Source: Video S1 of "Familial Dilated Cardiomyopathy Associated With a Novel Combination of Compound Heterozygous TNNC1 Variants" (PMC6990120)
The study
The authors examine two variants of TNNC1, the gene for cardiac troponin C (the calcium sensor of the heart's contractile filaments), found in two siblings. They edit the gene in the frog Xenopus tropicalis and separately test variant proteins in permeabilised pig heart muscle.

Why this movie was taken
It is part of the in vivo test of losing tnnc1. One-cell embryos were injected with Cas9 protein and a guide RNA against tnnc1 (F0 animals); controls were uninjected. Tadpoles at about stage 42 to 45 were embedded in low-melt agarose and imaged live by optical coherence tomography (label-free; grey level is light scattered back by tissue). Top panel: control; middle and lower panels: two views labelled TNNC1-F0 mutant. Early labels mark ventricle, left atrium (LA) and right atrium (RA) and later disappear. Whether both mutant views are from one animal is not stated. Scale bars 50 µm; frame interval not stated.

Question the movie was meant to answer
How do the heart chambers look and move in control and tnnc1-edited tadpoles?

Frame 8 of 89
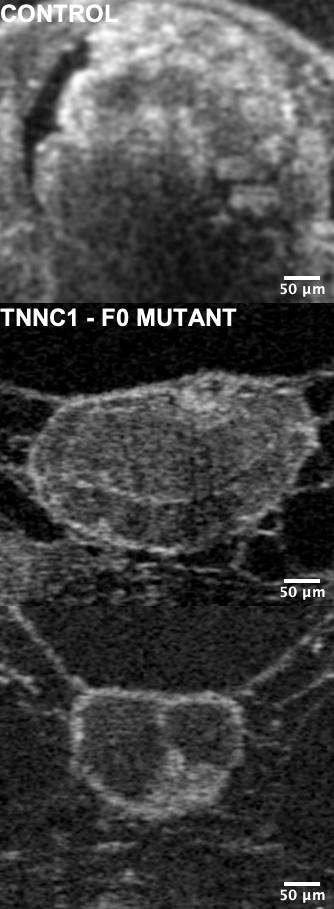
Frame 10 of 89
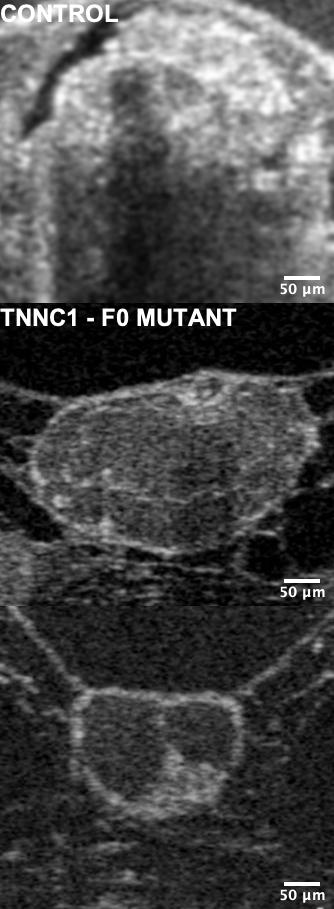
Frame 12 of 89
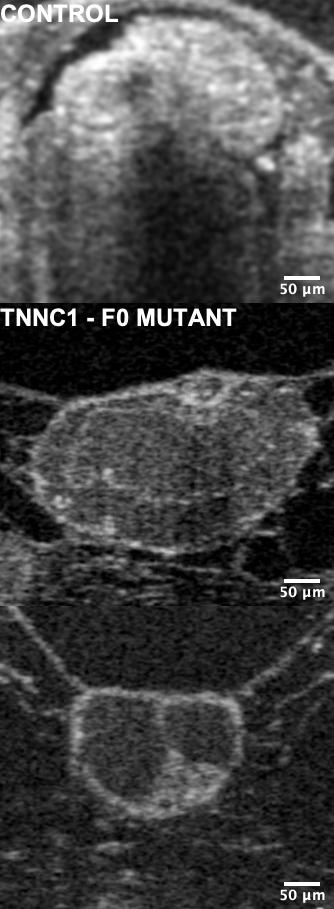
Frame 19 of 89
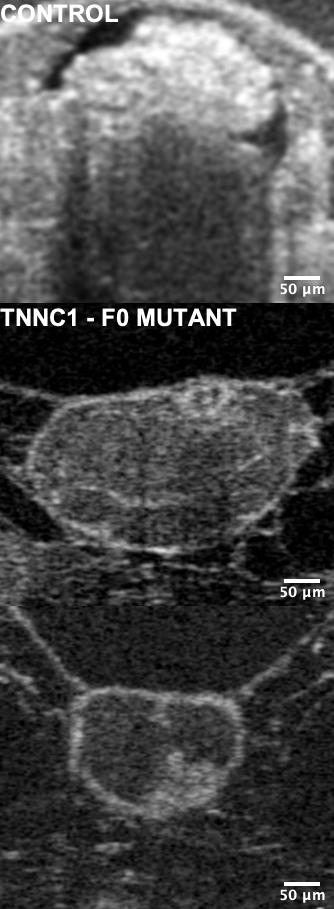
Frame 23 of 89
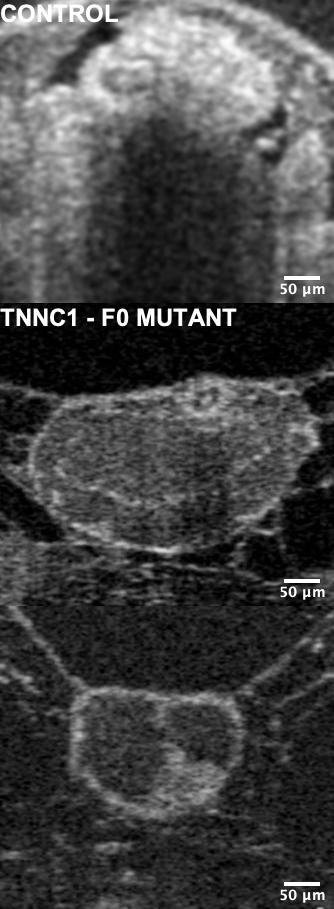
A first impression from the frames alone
The edited ventricle keeps a regular rhythm with brief, tiny twitches and a long rest. Seen: four out-and-back movements peak near 11, 36, 61 and 86, about 25 frames apart, with the same landmarks each time. Each takes roughly 10 frames, then the chamber rests. The control cycles every 26 frames or so and shortens for about 17 of them. Established: troponin C acts downstream of pacemaking and calcium release, so its loss should spare the rhythm and remove force. Inference: the rhythm probably survives while force is nearly lost, and the remaining contraction is short as well as small. This could reflect residual or mosaic troponin C, or a low-calcium-sensitivity twitch that exceeds threshold only briefly. Similar rates assume that both clips have the same frame interval, which is not stated.

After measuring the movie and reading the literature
Edited heart view pulses regularly without measurable shrinking
In the one edited tadpole view labelled ventricle, all four recorded pulses are regular and brief, yet the heart's outline in that slice slightly enlarges and its inner cavity does not shrink, so a rhythm survives but contraction of the ventricle is not shown.

First, what counts against the reader. If the edited ventricle were contracting in this slice, its section should shrink. In four of four pulses the outer outline grew by 2.3-2.5%, and the inner cavity changed by -0.2 to +3.4%. The same method gave at most 0.3% between rest periods and recovered artificial shrinks as small as 3%. So contraction of the ventricular wall is not shown here. Area in one slice is not volume: bright spots appear at peak, suggesting that tissue crosses the plane.

The observation itself stands. In this one edited view, four pulses recur every 24.8 frames with flat rests between; the one control beats every 26.4. Pulses last about 7 frames at half height. A fair control figure is about 13, not 17, because image similarity saturates with large motion.

The motion is uneven. The outflow bulb rises about 11 um and changes shape. The left wall and lower-left inner sheet move inward, which favours some local contraction, while top and right edges move outward. I think the slice is mainly pushed, filled or shifted by another heart segment (0.6), with a weak wall twitch less likely (0.25). The bulb appears to lead, but scanning within a frame and scatter across 80 tiles leave that unsettled. Tissue below moves in phase by about 1 px, so outside movement is unlikely but not excluded.

The reader missed that the edited atrial view pulses every 32.6 frames, with no trace of the ventricle's period. Different animals, times or frame intervals may explain this; the paper gives none. Hence a spared heart rate cannot be claimed. Blocking contraction slows zebrafish hearts, and inert frog hearts keep calcium waves at lower frequency.

The source paper already reports almost imperceptible motion and ineffective contractility; Figure 4 has stills only. Rhythm, duration and the sign of area change are not reported there. The nearest opened work, frog myh6 loss, describes dilated chambers, a constricted inner tube and faint useless twitching. What remains new is the timing and area sign in a single tnnc1-edited view: modest, and of a known kind.

Seen: pulses, timing, displacement, area sign. Untested: cause, force, calcium, residual troponin C, and whether any other edited animal behaves this way. Volumetric OCT with known frame interval, calcium imaging and myosin block would decide.

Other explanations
1. Weak active twitch of the ventricular wall in the slice, 0.25. For: inward motion at lower left. Against: outline grows and cavity does not fall in 4 of 4.

2. Outflow bulb leading and pulling the ventricle, about 0.2 (part of the 0.6). For: biggest motion and changing shape; earlier half-rise than left wall and lower inner sheet by 0.3-0.7 frame in 4 of 4; tiles, bulb -0.12 and left wall +0.9 frame. Against: sideways scanning within a frame could make up to about 0.45 frame of this; across 80 tiles, lag does not depend clearly on distance from the bulb (0.25 +/- 0.18 frame per 100 px). Timing is unsettled.

3. Mouth, gill or body movement, 0.1. For: tissue below moves in phase, and about as early as the heart. Against: only about 1 px; fluid above shows nothing. No breathing landmark is in view.

4. Splicing or display artefact, under 0.03. Frame differences never reach zero; one-period correlation is no higher than between neighbours. Different resampling of panels would affect only rate comparison.

5. Short twitch from low calcium sensitivity, 0.1 (a cause within rival 1). Fits a narrow pulse, but no calcium signal exists and contraction itself is not shown.

6. Different periods of the two edited views as loss of atrium-ventricle coupling, 0.1. Different animals, times or frame intervals are likelier; none is stated.

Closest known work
Nearest: PMC2786259 (passages read), X. tropicalis myh6 loss. Mutants have no heartbeat, dilated chambers and a constricted inner (endocardial) tube; about half of morphants have no detectable beat and the rest show 'faint twitching insufficient for blood circulation'. Same: frog, sarcomere gene, ineffective movement, inner sheet apart from the outer wall. Differs: myosin rather than troponin C. Left as new: timing and area sign of such a pulse in one tnnc1-edited view.

PMC4990356 (passages read): frog adprhl1 knockdown; inert hearts, calcium waves in 22 of 22, at reduced frequency. Same: rhythm separated from force. Differs: other gene, calcium imaged.

PMC5307353 (passages read): same laboratory's OCT; myh6 morphants with weaker shortening and dilated atria; no frame rate.

PMC11118826 (passages read): zebrafish tnnt2a knockdown or myosin block; calcium transients persist but slow, with atrioventricular block in the knockdown.

PMC3825550 (passages read): partial tnnt2a knockdown lowers heart rate and contraction velocity. These two go against assuming rate is spared.

PMC6918781 (passages read): zebrafish tnnt2a; outflow-tract movement needs its own Tnnt2 supply, which tells against an outflow tract that works independently of troponin.

PMC6763566 (passages read): frog myh6 morphants empty poorly. PMC7731788 (passages read): brain-fluid flow, not close. Ho et al. 2009 (zebrafish TnnC1) was not opened; searches did not return it.

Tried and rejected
Frame-by-frame contour tracing of the inner sheet was too noisy. Hand tracing was ambiguous at lower right. Both were superseded by per-pulse optical-flow area with a rest null and synthetic-shrink control; that control uses smooth motion and does not test tissue entering the plane. Some edge readings jumped between features (inner bottom x=225, inner top x=140, bulb top x=205), and some templates mismatched at peaks; none is relied on. Control duration from image similarity was dropped as inflated. Bulb-first timing failed to reach significance across tiles. My first draft said the outer wall was nearly still and outer area changed under 1%; checks correct this. Beats per minute were not calculated. Searching for another tnnc1 frog study returned only the source.

